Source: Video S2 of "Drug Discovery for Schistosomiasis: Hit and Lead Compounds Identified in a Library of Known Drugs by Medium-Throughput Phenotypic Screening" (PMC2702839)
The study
The authors screen a library of known drugs and other compounds on the blood fluke Schistosoma mansoni, first on schistosomula (larvae made by mechanically removing the tails of cercariae), then on adult worms in culture, then in infected mice. Compound effects on the worms are scored by eye under an inverted microscope.

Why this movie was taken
It is the control for a companion movie of drug-treated schistosomula. These worms were kept for 7 days in vitro without test compound; the screen's controls received 0.5% DMSO, though the caption does not say so for this movie. Screen cultures were kept in Medium 169 with serum at 37°C, 200-300 worms per well. Single panel, transmitted light, no fluorescent marker; each small elongated or curved body is one schistosomulum, about 200 × 60 µm. 188 frames; frame interval and playback speed are not stated, and there is no clock or scale bar.

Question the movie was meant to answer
What do control schistosomula look like, and how, if at all, do they move, after 7 days in culture?

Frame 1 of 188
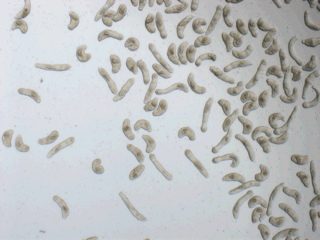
These are week-old schistosomula, the larval stage that in a host follows skin entry, when *Schistosoma mansoni* migrates through skin and blood vessels to the lungs. Each worm is covered by a living syncytial tegument, which exchanges nutrients and ions with its surroundings and, after transformation, carries a double outer membrane. Beneath it lie thin circular and stronger longitudinal muscles, described by actin staining [PMC9062357]. From work on flatworms generally, circular contraction makes the body long and thin, longitudinal contraction shortens it, and one-sided longitudinal contraction bends it. The control asks whether this neuromuscular system and the body wall stay sound after seven days without test compound, so that drug damage can be recognised.

Most of the population looks intact: bodies are translucent with smooth, continuous outlines, and I see no uniformly dark, granular worms. A few in the dim, crowded part are lobed or uneven; folding, overlap and surface damage cannot be told apart here. The worms are slender and straight, short and stout, C-shaped or tightly curled, as expected if muscles are caught at different contraction phases. Some length differences could instead reflect uneven development toward the elongated lung form. Darker mid-body patches are probably gut; the large skin-penetration glands are already undetectable by day 3 in other work [PMC9062357]. One still cannot separate active bending from fixed posture; the following frames must show that.

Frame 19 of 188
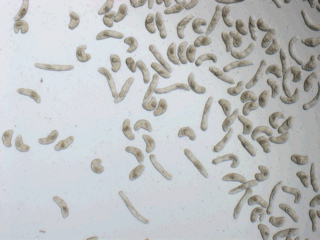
The worms' body-wall muscles are working: several schistosomula change shape while their immediate neighbours hold still, so this is muscle activity and not drift or medium flow. The clearest case is in the dense group, where a worm with one end drawn out into a thin process pulls it in and becomes short and stout. An isolated worm on the sparse side likewise shortens to roughly two-thirds of its length and widens, as expected if longitudinal muscles shorten a body of nearly constant volume. Other worms do the reverse: two straight ones lengthen slightly, and a tightly coiled one opens into a C, probably as longitudinal muscle relaxes on its inner side.

The worms act out of step, which fits each being driven by its own nervous system. Many barely change, and those that move stay roughly in place, so this is motility without much travel. Some of the length differences noted earlier are therefore contraction state, not development. Outlines stay smooth through these deformations, suggesting the tegument remains flexible.

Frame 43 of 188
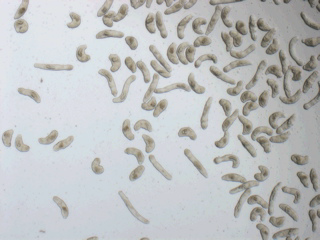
The worms now show that they can contract different parts of the body wall separately. A straight worm in the middle of the field bends its two ends in opposite directions into an S, which needs longitudinal muscle shortened on one side near one end and on the other side near the other. The bend forms early in the interval and is then held, so it looks like sustained regional contraction, probably under local nervous control.

Near the edge of the crowd, a slender worm gradually shortens and hooks its free end round. Its other end is drawn into a thin neck that meets the tip of a neighbour. As the body shortens, that neck narrows instead of pulling away, so the two worms are probably in contact and the neck may be stretched between them, perhaps by a sucker holding on; overlap of two tips is the alternative. Other worms curl independently: one C-shaped worm closes almost to a ring while another opens. A third becomes a compact oval, through shortening or by rolling edge-on.

Many neighbours, including the longest straight worms, barely change, and none clearly travels. Uneven, on-the-spot activity therefore still describes this population, and the bending worms keep smooth outlines even around tight bends.

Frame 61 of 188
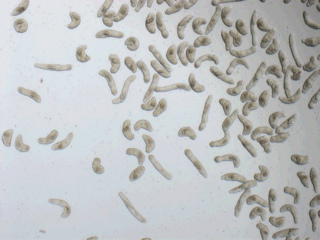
The schistosomula keep cycling through shapes, and muscle contraction can be abrupt: in the lower crowded group, a slender, straight worm holds its length for most of the interval, then shortens by about a quarter within a few frames. That suggests a rapid longitudinal contraction, perhaps triggered by a burst of motor-nerve activity. Nearby, a straight worm gradually lengthens and arches; higher in the crowd another stretches markedly and thins, as expected if circular muscle squeezes the body while longitudinal muscle relaxes.

Bending is reversible too. A C-shaped worm near the crowded edge straightens while another arches, and the isolated worm on the sparse side slowly extends and hooks one end. A compact oval worm opens to a notched shape, then appears as a round coil, so some ovals are probably curled worms seen edge-on, supporting rolling over shortening in such cases.

Many long, straight worms remain nearly still and none clearly travels, so activity is intermittent. The moving worms mostly keep smooth outlines, although the one that stretches is slightly bumpy along its length, perhaps because its muscle is not evenly contracted.

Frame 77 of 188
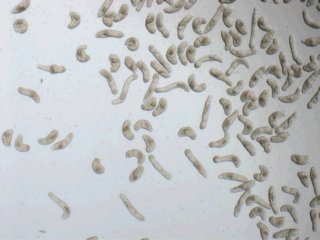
The schistosomula can now be seen contracting one stretch of the body harder than the rest. An isolated worm on the sparse side, long and straight at first, bows slightly, then shortens by about a quarter and swells in one half while the other half stays thin. Longitudinal muscle has probably shortened the swollen part while circular muscle keeps the other narrow; the body contents, nearly constant in volume, are pushed into the bulge. Its smooth outline and the preceding contraction argue against a tegumental bleb.

In the crowd, a straight worm shortens and thickens early and holds that shape, whereas a slender neighbour stays extended and contracts only late, again suggesting independent timing. Other worms extend: the hooked worm below the sparse area opens out, and an arched one in the crowd lengthens. A round coil becomes notched, then round again, by either uncurling or rolling.

Many worms still barely move, and none clearly travels.

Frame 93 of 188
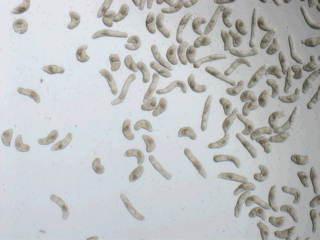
The schistosomula complete whole cycles of contraction and re-extension, so muscle shortening is not a terminal contracture. At the crowd's edge, close to the worm hooked against its neighbour's tip, a slender worm shortens by about a fifth and swells at mid-body, then within about four frames is long and thin again. Probably its longitudinal muscle contracts and relaxes while circular muscle squeezes it back to length.

The isolated worm with the swollen half goes further: its thin half is drawn in early, leaving a short body, thick in the middle and tapered at both ends, and it stays short. Its length falls by about a fifth and its projected area by only about a tenth, as expected if a body of constant volume becomes shorter and thicker. That supports contraction rather than a tegumental bleb. In the crowd a stout worm instead extends by about a third, quickly at first and then slowly, while an arched neighbour straightens and lengthens. Near the crowd's edge another worm lengthens and bows, and beside it the round coil opens into a C, favouring uncurling over rolling for this worm.

Most others hardly move, and none clearly travels.

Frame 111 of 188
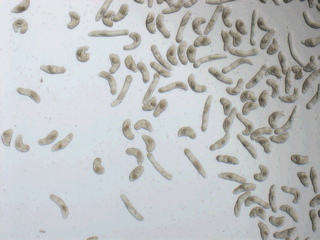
The schistosomula contract and re-extend on different time courses: in the worms followed here, shortening is abrupt and lengthening is slow. In the crowd, a straight worm stays long for half the interval, then shortens by about a fifth and thickens within three frames. At about the same time, an arched worm lower down shortens and straightens. Longitudinal muscle probably fires in a burst, whereas elongation needs it to relax while circular muscle squeezes the fluid-filled body, perhaps a slower process.

The isolated worm that had drawn itself into a short, tapered body begins to re-extend, gaining about an eighth in length but remaining far shorter than at first. Its contraction has therefore started to reverse, which makes a tegumental bleb unlikely. The coiled worm near the crowd's edge opens from a C to a hook with a free straight limb, strengthening the case for uncurling over rolling, while its bowed neighbour straightens and lengthens. A stout worm just below also lengthens.

Most others barely change, and none clearly travels.

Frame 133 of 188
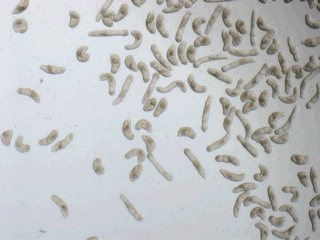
The schistosomula keep contracting different parts of the body separately, and one shows that extension can be fast too. The hooked worm near the crowd's edge draws in its free limb early, stays compact for most of the interval, then pushes the limb out again within the last few frames. Slow lengthening is therefore not a general rule. Probably the longitudinal muscle of that limb held a contraction, then relaxed as circular muscle squeezed the fluid-filled tissue outward.

In the middle of the field, a gently arched worm bends gradually into a shallow S, with opposite curves, as expected if longitudinal muscle shortens on opposite sides along its length. A slender worm deep in the crowd shortens by just over a quarter and thickens at mid-body, while others there lengthen and thin.

Many neighbours barely change and none clearly travels. Most outlines remain smooth and bodies translucent, so motility and body wall still look sound in most worms; a few in the dim, crowded part stay lobed and almost still, and their condition cannot be judged.

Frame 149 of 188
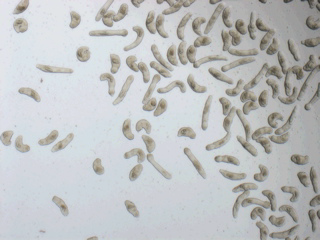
The schistosomula keep switching between shortening and elongation independently: two isolated worms on the sparse side do opposite things at once. The lower one swells at mid-body within the first few frames while its ends stay thin, then draws those ends in and finishes about a third shorter. Its projected area falls by only a fifth, as expected for a body of nearly constant volume. Longitudinal contraction probably begins in the middle and spreads, displacing that volume sideways. The upper one, short and tapered, stays so briefly, then lengthens by about 40%, mostly within a handful of frames, further evidence that extension can be rapid. In the upper crowd, a slender worm shortens by over a quarter, with a mid-body bulge at the end of the interval.

Bending also diverges: a notched ring closes into a disc, while a nearby C-shaped worm opens into a hook with a longer limb. One-sided longitudinal muscle probably tightens in the first and relaxes in the second, though rolling could contribute to the disc.

Most worms in the middle of the field hold their posture and none clearly travels; most outlines remain smooth.

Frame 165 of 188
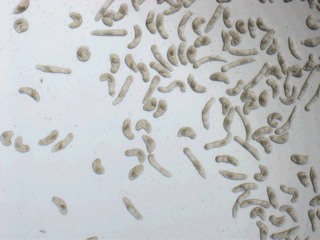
The schistosomula continue to reverse their contractions, and one now separates shortening from bending. In the middle of the field, a straight worm first shortens and thickens, then arches late in the interval, ending about a quarter shorter. Longitudinal muscle probably contracts around the whole body first, then more strongly on one side. A neighbour bows gradually without obvious shortening, so bending can also occur alone.

The lower isolated worm that had drawn in its ends steadily regains about a third of its length, and a slender worm at the crowd's edge stretches by about a quarter. In the upper crowd, the worm with a mid-body bulge draws in its tapered end and becomes evenly stout, supporting contraction that starts in the middle and spreads.

Bends also reverse: a hooked worm opens into a bean shape by mid-interval, while an isolated bean-shaped worm curls into a C. Many others hold posture and none clearly travels; most outlines remain smooth.

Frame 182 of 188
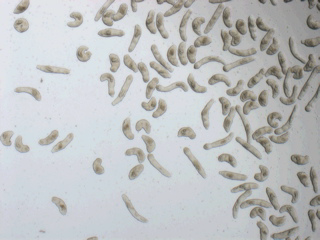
The schistosomula are still contracting abruptly and independently near the end of the movie. A long, straight worm at the crowd's upper edge shortens by about a quarter within the first few frames, then stays short. As it thickens, a dark patch appears mid-body, probably because gut contents are compressed into a thicker light path, though the worm may also have rolled. Darkness in one region therefore varies with muscle state and need not mean damage.

In the middle of the field, another straight worm shortens by over a quarter, mostly in the second half, and pulls its tip off a curled neighbour. That neighbour then opens into a notched C, through its own muscle relaxing or simply release from contact. At the crowd's edge, the worm long joined to its neighbour by a thin neck also comes free early in the interval. Its tip straightens and the neighbour's end becomes blunt, as expected if both had been stretched by contact.

Other worms extend: the lower isolated worm lengthens gradually by another quarter and bows, an isolated C-shaped worm pushes out a slender end, and the S-shaped worm flattens its bends. Many others hold posture, and none clearly travels.

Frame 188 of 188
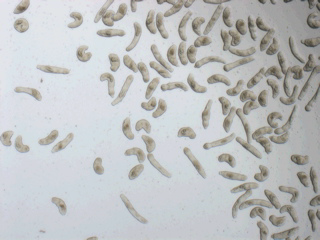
The schistosomula are still bending, shortening and extending independently as the movie ends. The S-shaped worm in the middle of the field draws in one end steadily, shortening by about 15%, flattening its bend and leaving its neighbour; probably longitudinal muscle now pulls along both sides instead of opposite ones. A bent worm nearby holds its angle, then straightens late into a spindle with a darker, thicker middle, again suggesting that darkness follows body shape, though rolling could contribute. At the upper edge of the crowd a straight worm lengthens by roughly a tenth and arches.

So after seven days these controls mostly remain translucent and smooth-outlined, with working muscle and presumably working nerves. Their movement is intermittent, uncoordinated between worms and almost without travel. Stillness over a clip this short therefore need not mean damage, but worms that never moved cannot be proved healthy, and tegument integrity is inferred only from outline.

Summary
Each schistosomulum has circular and longitudinal body-wall muscle [PMC9062357] around a nearly constant volume of fluid and tissue. Longitudinal contraction shortens and thickens it, one-sided contraction bends it, and, as known from other flatworms, circular contraction with longitudinal relaxation lengthens it. Two isolated worms bear out the constant volume: as they halved in length and re-extended, projected area followed the square root of length.

By frame 19 some worms had changed shape while their neighbours held still, so the movement is muscular and not drift. By frame 43 one worm had bent into an S, showing regional control. Abrupt shortening appeared before frame 61, and full contraction and re-extension within a few frames before frame 93. One isolated worm was long at frame 61, short by frame 93, had barely begun to recover by frame 111 and was long again by frame 149. Another shortened by about a third between frames 133 and 149, then more than regained its length by frame 188. Extension was sometimes slow (to frame 111) and sometimes fast (to frames 133 and 149).

Worms acted out of step, many held posture, and none clearly travelled; the centres of isolated, moving worms stayed within a small fraction of a body length. Most outlines stayed smooth and bodies translucent, but a few worms in the dim, crowded part were lobed or uneven. Nervous control is inferred, not seen; in other work, schistosomula depleted of a serotonin receptor found in their nerve fibres become hypoactive [PMC3894222].

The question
After seven days in culture, control schistosomula are mostly translucent, smooth-outlined, and slender, stout, C-shaped or coiled. They move by shortening, lengthening, bending and uncurling, independently and intermittently, almost on the spot. Repeated shortening and elongation is also the main movement described for cultured schistosomula elsewhere [PMC3894222]. Of 24 worms standing alone in frame 1, 15 changed outline by at least 30% of their area at some time, while nine kept nearly the same posture. Frame 1 shows appearance, frames 61, 111 and 149 show changing shapes, and frame 188 shows that both persist.

The movie answers only partly how much they move, because without a frame interval there are no contraction rates. In the companion movie of imipramine-treated worms, outlines changed about three and a half times as much over five frames; if both were recorded at the same interval, these controls are much less active. Worms that stayed still cannot be called healthy or damaged from this clip, and tegument integrity is judged only from outline.

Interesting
First, some worms keep almost the same posture throughout, such as the bean-shaped worms at the sparse edge, while others cycle repeatedly. This could reflect long rests, developmental differences or poor health. The difference is clear within this clip, but its cause is unknown. Tracking individuals for hours, then applying a viability dye or serotonin, which stimulates schistosomula [PMC3894222], would separate these.

Second, worms deform strongly without travelling. Perhaps they lack the confinement that a vessel or tissue gives, or a directional cue. They may be able to grip: two worms stayed joined tip to tip by a thin neck from about frame 43 until they parted just before frame 170, though overlap could look similar. I am confident that they do not travel but only guessing at the cause. Narrow channels or a collagen gel, with and without a serum gradient, would test it, and close-ups of touching worms would show whether suckers hold.

Third, some contractions begin as a mid-body swelling, and the middle can darken as the worm thickens. Contraction may start centrally and spread, with a longer light path through the gut causing the darkness. I am moderately sure of the sequence, less of the cause, since rolling could contribute. Faster, higher-magnification imaging with calcium-sensitive dye would test it.

